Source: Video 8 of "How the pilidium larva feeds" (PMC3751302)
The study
The authors use high-speed video of held or trapped, lab-reared larvae (pilidia) of the nemertean worm Micrura alaskensis, two to four weeks old, to work out how they feed on small planktonic algae. The larva has two lateral lappets with a space (the vestibule) between them, leading to a buccal funnel and stomach. A primary ciliated band runs along the lappet margins; a separate inner ciliated band lies just inside them.

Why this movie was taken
It is one of a set on the ciliated bands of the lappets while the larva is offered the cryptomonad alga Rhodomonas. These recordings were chosen because the algal cell stays nearly in focus as it passes a lappet. Unlabelled live larva, transmitted light (apparently DIC), one focal plane, no fluorescent markers. Single panel; two excerpts play one after the other. Recorded at 500 frames per second, played at 30 (about 16x slow motion); no printed clock. Scale bar 50 µm. How this larva was held is not stated.

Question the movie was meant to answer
What do the lappets and their ciliated bands do, at different places along the margin, when an algal cell arrives?

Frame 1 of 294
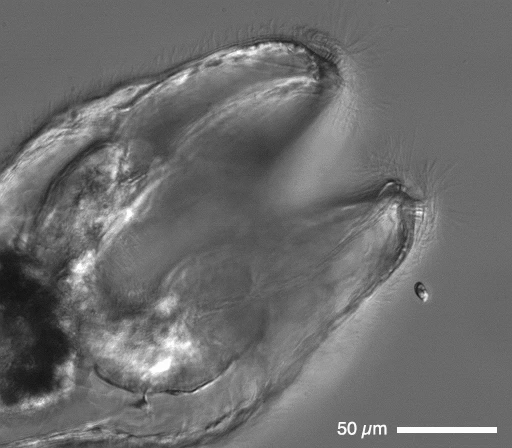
The larva feeds by driving water with cilia and directing suspended algae into the vestibule between its lappets, from which food continues to the buccal funnel and stomach. Here two lappet margins reach forward and are seen roughly edge-on, with the vestibule opening between them. Each rim carries a fringe of long cilia, which probably belong mostly to the primary band. The inner band should lie just inside it, but this single focal plane does not let me separate the two with confidence. Sparser, shorter cilia clothe the outer epithelium. The lappets are thin, largely transparent epithelial folds, and in pilidia generally they contain muscle and nerve, so a lappet can potentially bend as well as beat its cilia.

The movie tests whether the margin merely carries prey along passively or responds locally when a cell arrives. At 500 frames per second, changes in ciliary beat or lappet posture within tens of milliseconds should be resolvable.

At the moment the vestibule is open, its rims roughly 55 µm apart. One Rhodomonas cell, about 10 µm long, lies outside the vestibule, off the outer face of the nearer lappet and apparently just beyond its cilia. No capture response is evident yet, and one frame cannot show flow direction or beat.

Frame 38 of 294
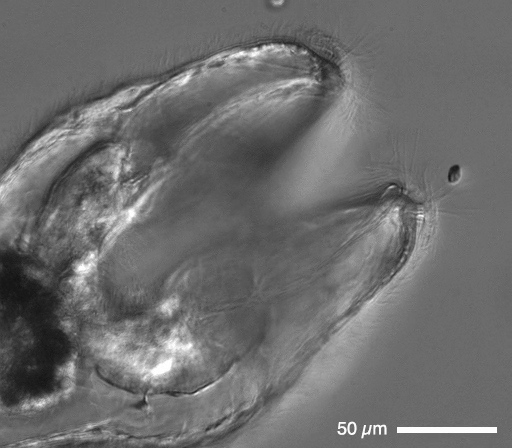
The primary band is drawing water from outside the lappet around its rim toward the vestibule, and the alga is riding that current. It travels about 65 µm in roughly 75 ms, creeping along the outer face at around 0.5 mm/s, then speeding up to about 1.4 mm/s as it rounds the margin, where the long cilia are. That is several times faster than a cryptomonad of this size is likely to swim, so ciliary flow must carry it, although its own flagella may contribute a little.

The long marginal cilia sweep continuously from the outer face toward the vestibule, the direction known for the pilidium's primary band (PMC5655816). The alga's course bends around the rim and its long axis turns the same way, as expected in a curved, sheared stream. Its trailing end now lies at, or just beyond, the tips of these sweeping cilia, so a touch is possible, but it is not held.

One long, straight cilium on the vestibular side of the rim stays still while its neighbours beat. It may be sensory: marginal cells with a single sensory cilium are described in another pilidium (PMC3670813). Neither lappet has changed posture, and the alga has not entered the vestibule.

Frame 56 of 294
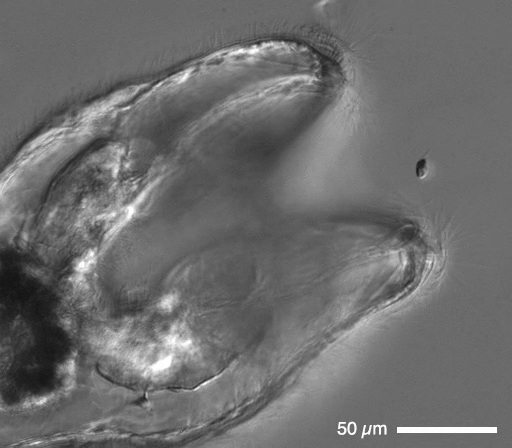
The nearer lappet now swings outward, widening the vestibule mouth in what is probably a muscular response to the alga. Its rim stays nearly still for about 18 ms, then moves about 20 µm in the next 18 ms, while the opposite lappet nearly holds its position. The mouth widens from roughly 60 to 80 µm, and such a local, one-sided bend is hard to attribute to ciliary beat.

The alga's path fits a change from ciliary transport to suction. It slows from about 1.3 mm/s almost to a standstill as the swing starts, then turns and accelerates back toward the retreating rim, exceeding 1 mm/s. Water filling the enlarging vestibule would pull it this way. In the 5–20 ms before the swing, sweeping marginal cilia reach the alga's trailing end in this plane, so contact is a plausible trigger, though not proven. The straight, still cilium nearby does not visibly bend.

The marginal cilia keep sweeping toward the vestibule throughout, so they do not arrest, and distance from them may explain the slowing. The upright cilia on this lappet's vestibular side, probably its inner band, drop from view as it swings, either flattening against the inner face or leaving the plane. The alga now hangs across the vestibule entrance, not yet inside.

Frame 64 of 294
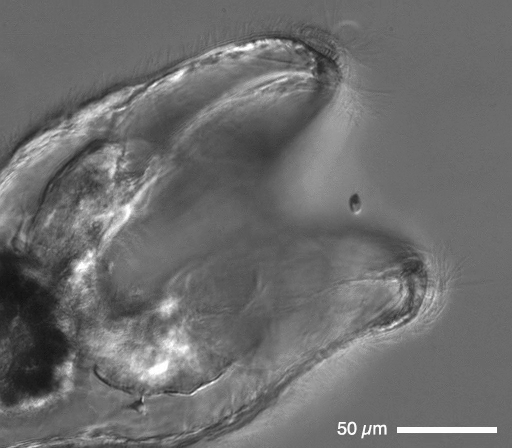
The lappet's outward swing is now drawing the alga into the vestibule, and this strengthens the case for suction. Over 16 ms the rim moves another 16 µm or so, near 1 mm/s, while the opposite rim barely shifts and the mouth widens to nearly 100 µm. The alga travels about 38 µm, mostly at 2–2.7 mm/s, roughly twice its speed at the end of the last interval, and crosses the line between the two rims to lie just inside. It passes well clear of the nearer rim's cilia and keeps its long axis almost constant, as expected in bulk inflow rather than from a push by individual cilia.

The bend is concentrated in the outer part of the lappet, whose base scarcely moves. Fine strands running to the rim are probably muscle fibres, though I cannot see which ones shorten. Marginal cilia on the moving rim continue to sweep toward the vestibule, so the muscular stroke is added to the ciliary current and does not replace it. No cilia now stand up over this lappet's vestibular face.

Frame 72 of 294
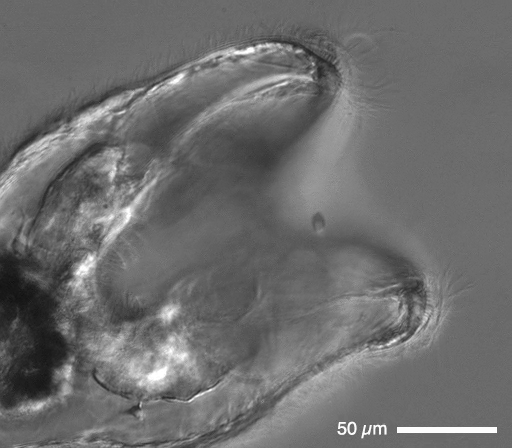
The outward swing of the lappet is running down and the inflow is weakening with it, as suction predicts. The rim moves another 9–10 µm, slowing from about 0.7 to 0.5 mm/s, and the mouth reaches about 110 µm. The opposite rim and gut shift 2–3 µm the same way, so part of this is now whole-body movement. The alga covers about 20 µm deeper into the vestibule, slowing from around 1.7 to 1 mm/s.

At this size viscosity stops coasting almost at once, so the alga's continued advance means water is still entering. Lappet regions outside this plane may still be expanding, or cilia lining the vestibule may be drawing the water in; some of those near its inner end are now resolvable, but their beat is not clear. The alga, now some 35 µm inside the mouth and slightly defocused, has probably also moved in depth.

Marginal cilia on the swung rim keep sweeping. On the opposite lappet, long cilia on the vestibular side now stand out across the entrance, probably the inner band rising there while the swung lappet's vestibular face stays bare. The alga is enclosed but not yet swallowed.

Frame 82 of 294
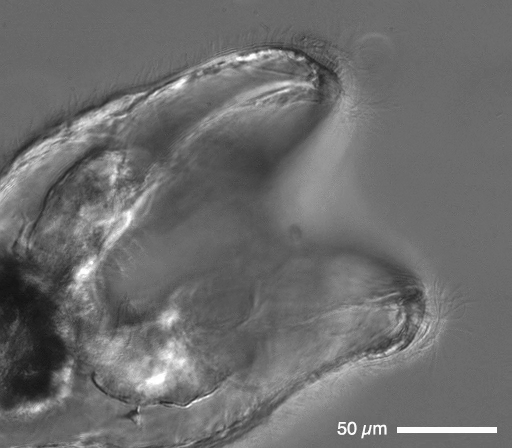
The suction stroke is nearly spent, and the larva now holds the vestibule open while the alga drifts deeper. The lappet that swung moves only about 4 µm, half of it shared with the gut, and the mouth stays near 110 µm. The opposite lappet dips 3–4 µm the same way, so much of this is also whole-body movement rather than a closing stroke.

The alga moves another 13 µm or so inward in 20 ms, slowing from about 0.7 to 0.5–0.6 mm/s. Since it cannot coast, water must still be moving inward, drawn by slower expansion outside this plane, by vestibular cilia, or by both. Its growing blur suggests it is leaving the focal plane, so its true speed may be higher.

Marginal cilia on the swung rim go on sweeping toward the vestibule, so the primary band keeps pumping after the stroke. Upright cilia persist on the opposite lappet's vestibular side. No contact or swallowing is visible.

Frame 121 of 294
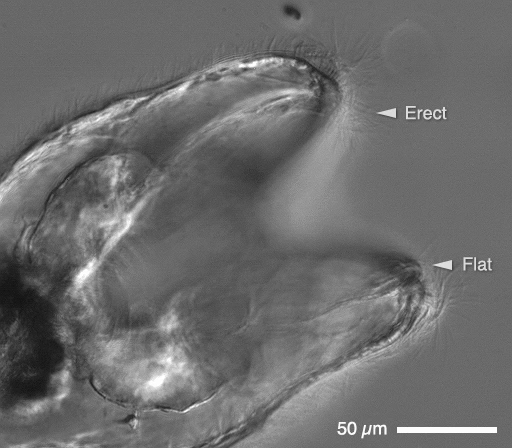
The larva has begun to narrow the vestibule slowly, while the cilia on the two lappets hold different postures. The captured alga drifts perhaps 10–12 µm deeper, then fades out of focus, so its fate is unresolved. The swung lappet's rim returns inward by about 8 µm and the opposite rim dips 3–4 µm. The gut moves only 1–2 µm, so this is more than whole-body drift, probably early muscle relaxation or elastic recoil.

The authors label cilia at the opposite lappet's rim "Erect" and those on the vestibular side of the swung rim "Flat". Both lie on the vestibular side, where the inner band runs. Flattened cilia there may leave the entry path clear and erect ones might help block escape, though neither effect is shown. Cilia on the swung rim's outer side are neither flat nor still.

A second alga approaches outside the opposite lappet at roughly 0.7 mm/s, showing that the feeding current persists. The final frames are a playback pause for labelling, so its apparent halt is not biological.

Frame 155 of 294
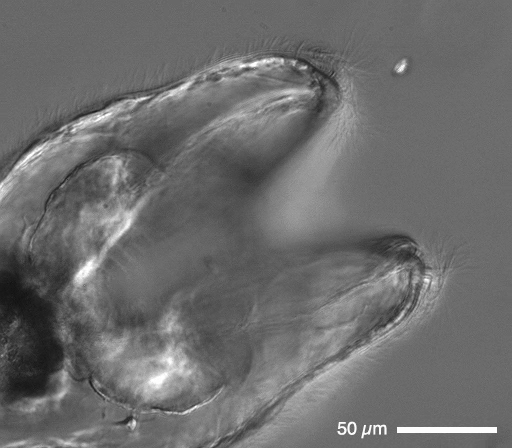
The larva keeps its feeding current running while it slowly closes the vestibule, and a second alga is now carried around the opposite lappet. This cell speeds up from about 0.9 to 1.4 mm/s as it nears the long marginal cilia. As it curves around the rim, sweeping cilia reach its near side in this plane. It then turns its axis and slows to roughly 0.5 mm/s, ending well beyond the ciliary tips. The first alga also slowed near the tips just before its lappet swung, but here the nearby lappet stays still for the 20 ms that remain. Apparent contact is therefore not always followed at once by a swing. Weaker flow farther from the band or movement in depth could explain the slowing.

The previously swung rim moves another 11 µm inward, at about 0.2 mm/s and then 0.1, far slower than its outward stroke, consistent with muscle relaxation or elastic recoil. Cilia on that rim fan forward.

Deep in the vestibule a particle about the size of an alga comes back into focus, moving toward the gut at about 0.5 mm/s. It lies on the continuation of the first alga's path, so it is probably that cell being carried on by vestibular cilia as the lappet closes. Swallowing is not shown.

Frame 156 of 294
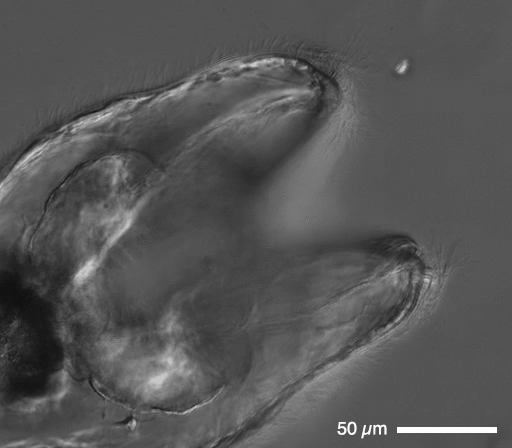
The larva shows no new response over these 2 ms. Both lappets hold their posture, the vestibule stays open and the gut does not shift. The second alga creeps on by roughly half a micrometre, about 0.3 mm/s. That is close to the measurement limit, but it fits the slowing already seen beyond the marginal cilia. The fine cilia projecting into the inner end of the vestibule look slightly different, but one frame step cannot separate beating from loss of contrast.

The whole field dims evenly, larva and open water alike, so this is probably an editing fade ending the first excerpt, not a change in the tissue.

The second alga therefore remains uncaptured when this sequence breaks off. This does not show that the opposite lappet ignored it: the first lappet stayed nearly still for about 18 ms while its alga slowed, so a response could have come later.

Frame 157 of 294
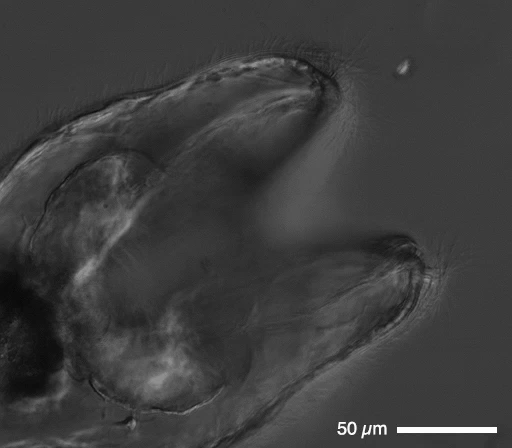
The larva shows no new feeding response in this 2 ms step. Both lappets, the gut and the open vestibule hold their positions, as expected over so short a time when the last rim movement was slow. The second alga shifts by roughly half a micrometre beyond the opposite lappet's cilia, still moving away from that rim. This is near the measurement limit, but it fits continued slow drift with no sign of capture.

Cilia projecting into the inner vestibule keep nearly the same arrangement. One step is too short to tell slow beating from rest, and the deepening fade hides fine detail. The alga-sized particle deep in the vestibule, probably the first alga, is still there and lies slightly farther toward the gut. It has therefore been retained so far, but whether it is swallowed remains open.

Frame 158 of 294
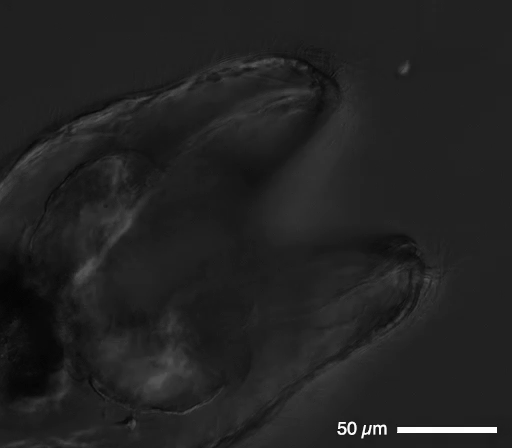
The larva makes no visible new response in this 2 ms step: both lappets, the gut and the partly reclosed vestibule keep their outlines. That fits the slow recovery already seen, since a rim returning at about a tenth of its outward speed would move only a fraction of a micrometre in this time. The second alga shifts by perhaps another half micrometre beyond the opposite lappet's cilia, which is consistent with continued weak drift but close to the measurement limit, and it shows no turn back toward the mouth.

The fine cilia in the inner vestibule and the faint dark mark can no longer be made out, but the deepening fade accounts for that, so it is not evidence that cilia flattened or that food was swallowed. The first excerpt therefore supports capture of one alga into the vestibule by a lappet swing, while its ingestion and the fate of the second alga stay unresolved.

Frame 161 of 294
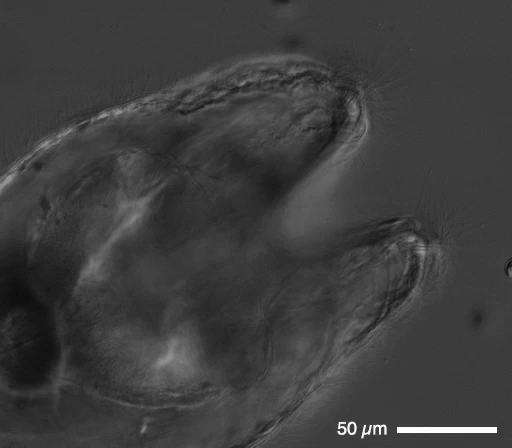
The larva now appears in a separate feeding episode, with its vestibule back near the width it had before the first capture. The rims are roughly 55 µm apart, against about 80 µm when the first excerpt ended. Because the recording has been cut, and the focal plane seems to have shifted slightly, this narrower mouth is a new starting posture, not a fast closing stroke. The body and gut look alike enough that this is probably the same larva.

Long cilia fan out from both rims, reaching some 15–20 µm, so both lappets are equipped to drive water and perhaps to sense prey. A sharply focused cell, probably the next Rhodomonas, is entering the field about 40 µm from the rim of the lappet that swung earlier, well beyond its ciliary tips. Blurred particles near both lappets may be algae at other depths. One frame step is too short to establish flow, and neither lappet has responded yet. The same lappet may therefore be tested again.

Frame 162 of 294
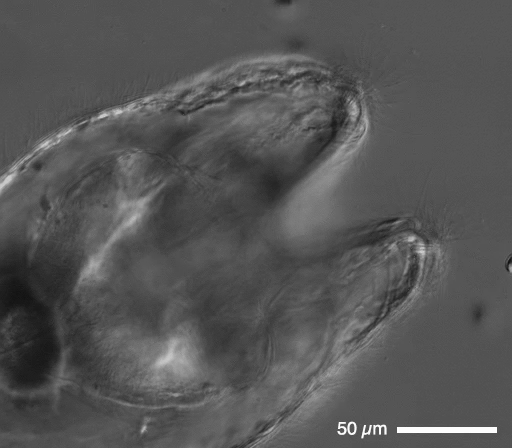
The larva's feeding current is already running as this second episode opens, before either lappet responds. In 2 ms the sharply focused cell, probably Rhodomonas, shifts by roughly 2 µm, or about 1 mm/s. It is not heading straight at the nearby rim, but moving forward past that lappet toward the level of the mouth. A blurred particle closer to the lappet's outer face moves a similar distance in the same direction, and one outside the opposite lappet shifts slightly toward its own rim. Such shared motion points to water driven by cilia, mainly the primary bands, rather than swimming. These speeds are rough, because one step is short and the cell is cut by the field edge.

Both rims and the gut hold still, so no suction stroke has begun. Long cilia on both margins and fine ciliary texture in the gut appear clearer, but the excerpt is fading in, so this is not evidence of changed beat.

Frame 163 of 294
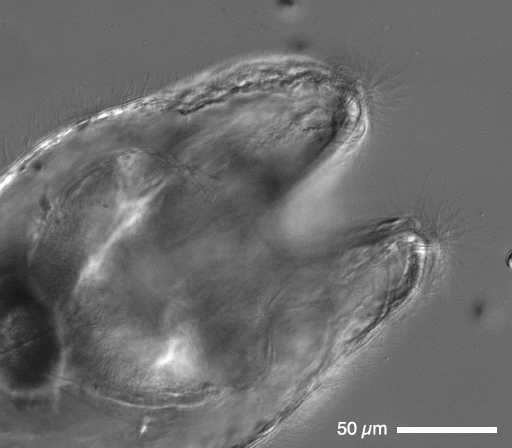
The larva is still only driving its feeding current; neither lappet has begun a suction stroke. Water on both sides continues toward the mouth end. The sharp cell, probably Rhodomonas, advances about 1.5–2 µm in 2 ms, again near 0.9 mm/s and still well clear of the nearby rim. The blurred particle beside that lappet keeps pace, and those outside the opposite lappet move toward its rim at perhaps 0.7 mm/s. A tiny speck just beyond the long cilia of the previously swung lappet moves faster, roughly 1.4 mm/s, whereas one off its outer face hardly shifts. This contrast fits marginal cilia as the main pump, although the estimates are rough and depth could contribute.

Both rims and the gut hold their outlines. Fine texture in the gut differs slightly, probably from cilia lining it, but the continuing fade-in prevents reading it as a change in beat.

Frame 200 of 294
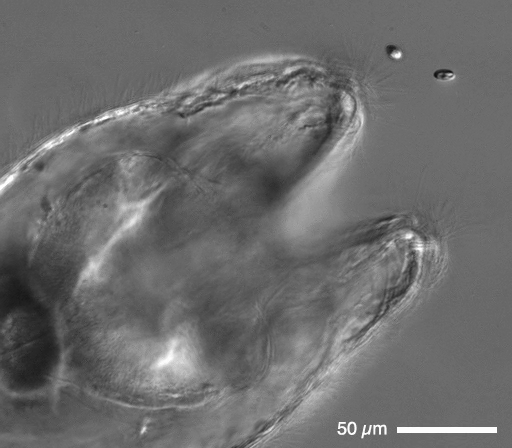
The feeding current carries two Rhodomonas cells around the opposite lappet, and that lappet has just begun to swing. The leading alga speeds up from about 0.9 to 1.7 mm/s as it passes the long marginal cilia, then slows to about 0.3–0.5 mm/s some 40 µm from the rim, with its long axis turned. The second follows, peaking near 1.1 mm/s, and stops abruptly near the ciliary tips in the last few milliseconds. Both come into focus, so the current probably also moves them in depth.

For about 70 ms both lappets hold still. Then, in the last 4 ms, the opposite rim draws back 3–4 µm while the other stays put, a start too abrupt for drift and probably muscular. The leading alga's slowing precedes this movement, but the second alga halts only as it begins. Sweeping marginal cilia reach the second alga's near side in this plane a few milliseconds earlier, so ciliary contact is a plausible trigger, though one plane cannot prove it. A long, straight cilium on this rim stays still while its neighbours beat; neither alga reaches it here.

The sharp cell I expected to test the previously swung lappet instead leaves the field, as does the blurred particle near it, with no response from that lappet.

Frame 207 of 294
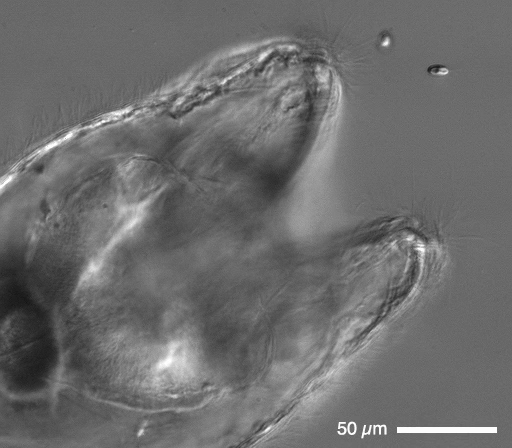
The opposite lappet is now clearly swinging outward, so the slight retraction noted before was the start of a second suction stroke, and both lappets can make one. Its rim moves about 17 µm in 14 ms at a nearly steady 1.2 mm/s, while the other lappet barely shifts. The mouth widens from roughly 57 to 75–80 µm. This one-sided bend at about the speed of the first swing again points to muscle, controlled separately in each lappet. Fine cross-lines sharpen along the rim, perhaps fibres under tension or buckled epithelium.

The algae begin to follow. The leading cell drifts slightly outward for about 6 ms, then turns back toward the retreating rim at near 0.4 mm/s. The nearer one moves the same way as the rim, at about 0.5–0.7 mm/s, and blurs as it changes depth. Both remain outside the vestibule. The rim's marginal cilia continue to sweep as it moves, some reaching close to the nearer alga, so the ciliary current does not stop for the stroke; firm contact is not shown.

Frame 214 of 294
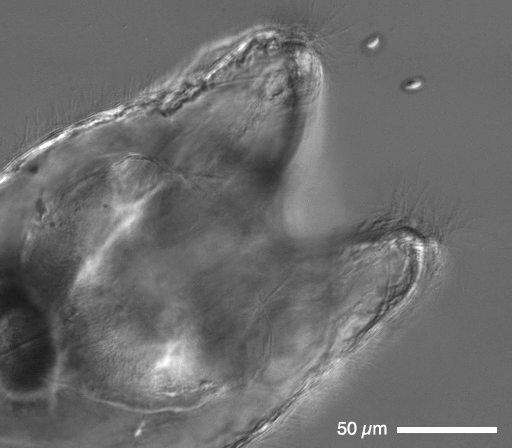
The second suction stroke is gaining hold on the water: the opposite lappet keeps swinging outward, and the farther alga now speeds toward the opening. The rim moves another 12 µm or so in 14 ms, slowing modestly from about 1.2 to 0.8 mm/s, while the other lappet stays put and the mouth widens to nearly 90 µm. Meanwhile that alga accelerates from about 0.8 to 1.4 mm/s and turns more directly inward. It ends up outpacing the rim, so it is not simply dragged along; water filling the enlarging vestibule explains this better. The alga nearer the rim follows the rim's retreat at roughly 0.5 mm/s, bending toward the mouth only at the end. Both are still outside.

A spot by the outer body wall shifts back 2–3 µm while the gut hardly moves, so the muscular pull probably reaches beyond the rim. Cilia on the stationary lappet now stand more upright over the vestibule, while few project from the swinging lappet's vestibular side, mirroring the erect and flat arrangement labelled earlier.

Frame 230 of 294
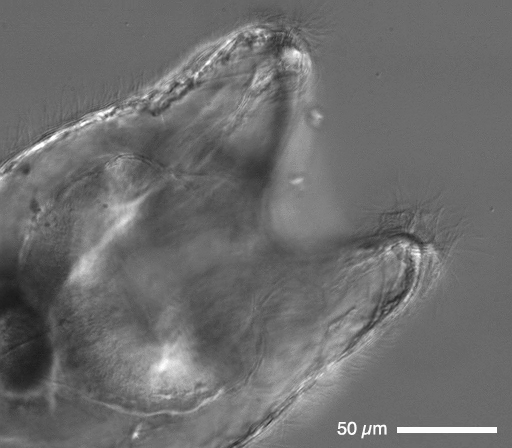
The second suction stroke has now captured both algae, so a single swing can take more than one cell. The farther cell travels about 75 µm in 32 ms, peaking near 2.7 mm/s before slowing to 1.9 mm/s, and ends some 30 µm inside the mouth. The cell nearer the rim follows at about 1.5–1.8 mm/s and lies just inside. Both pass beyond the ciliary tips, so bulk inflow, not ciliary handling, fits best.

Inflow peaks after the visible rim has slowed. It retracts only 6–7 µm, and the gut shifts 2–3 µm in nearly the same direction, so part of that is shared movement. The inner vestibular wall retreats perhaps 8 µm, so expansion has probably spread deeper, and perhaps beyond this plane. Cilia inside the vestibule may add to the flow, but their beat is unclear.

Cilia on the opposing, nearly stationary lappet still stand erect over the entrance, possibly helping retain prey. They shift and regroup as they stand, so the posture is not a frozen one. Neither cell has visibly been swallowed.

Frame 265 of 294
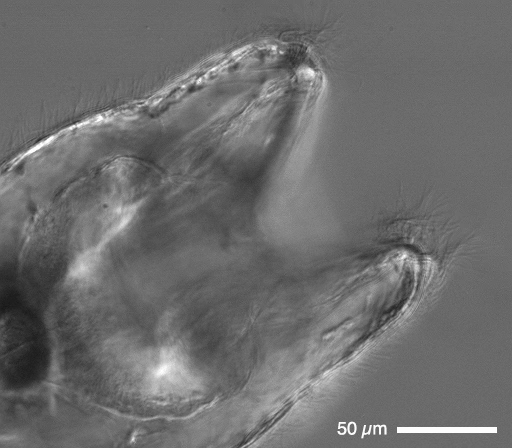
The larva has stopped expanding the vestibule and starts to narrow it, with both algae now inside. The swung rim returns about 10 µm, several times slower than its outward stroke. The opposite rim shifts 5–6 µm the same way and the gut 2–3 µm, so whole-body drift accounts for part of this. The rest is probably muscle relaxation or elastic recoil.

The deeper alga first advances at about 1.3, then 1.0 mm/s, fading near the vestibule's inner end. The other moves inward at about 1 mm/s, then slows to roughly 0.3–0.4 mm/s beside the swung lappet's inner face. Its full stop in between is a playback pause for labelling. Inflow may be weaker there, or the cell may touch the wall. Neither is visibly swallowed.

The authors label the swung lappet's vestibular cilia "Flat" and the opposing cilia "Erect", confirming the mirrored arrangement. Since the lappets have exchanged roles, posture follows which one swings, suggesting ciliary and muscular responses are coordinated, probably by nerves. In pilidia the inner bands beat outward during prey capture, against the primary band (PMC5655816), so these cilia are probably inner band. Erect cilia may bar escape, but no alga tests that here.

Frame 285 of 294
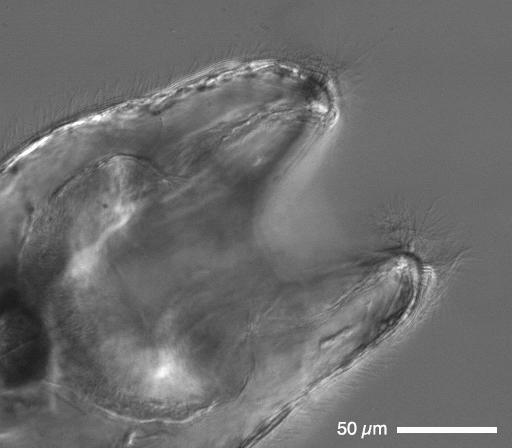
The larva is now closing the vestibule faster, and most of the movement is in the lappet that swung. Over 40 ms that rim returns about 17–18 µm, speeding up from roughly 0.3 to 0.6 mm/s, about half its peak outward speed. The opposite rim shifts only 3–4 µm and the gut about 1 µm, so whole-body drift explains little. Free elastic recoil against viscous water should start fast and slow down. The acceleration therefore suggests muscle tension being released progressively, or antagonist muscles pulling, probably with elastic help.

The lappet's outer wall loses its kink and rounds out, consistent with the outward bend having creased it.

Erect cilia persist over the opposing rim, bending and regrouping as they stand, while few project from the swung lappet's vestibular face, so closure begins before this ciliary arrangement resets. The mouth narrows from about 100 to 87 µm. The alga beside the swung lappet stays visible as a small refractile body and moves about 12 µm further in at near 0.3 mm/s, lagging behind the rim. It may be carried by the closing wall, by vestibular cilia or by both, but it is not being expelled. The deeper cell can no longer be followed, and swallowing remains unseen.

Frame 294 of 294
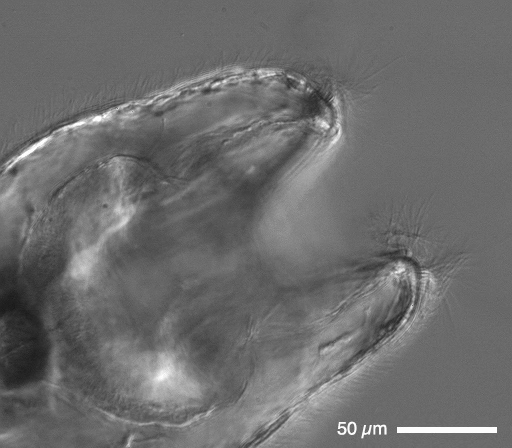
The larva keeps closing the vestibule at a fairly steady pace, but the movie ends before the lappet has recovered. The swung rim returns another 8 µm or so in 18 ms, near 0.4–0.5 mm/s, while the opposite rim moves 2–3 µm and the gut 1–2 µm. Closure is therefore no longer accelerating, and a controlled release of muscle tension, antagonist muscles and elastic recoil against viscous water all remain possible. The mouth narrows from about 87 to 81 µm, still well above its starting 57 µm.

Closing must displace water, so outflow could carry prey back out. Yet the alga beside the swung lappet moves another 4–5 µm inward, and none is seen leaving. The opposing erect cilia stand where they might bar that route, but they continue to bend and regroup, so they are a moving screen rather than a rigid fence. Few cilia yet project from the swung lappet's vestibular face.

Across both episodes, either lappet can respond alone, swinging outward to draw in algae that the ciliary current delivers. Marginal cilia reach an alga shortly before each swing, but the trigger is not proven and swallowing remains unseen.

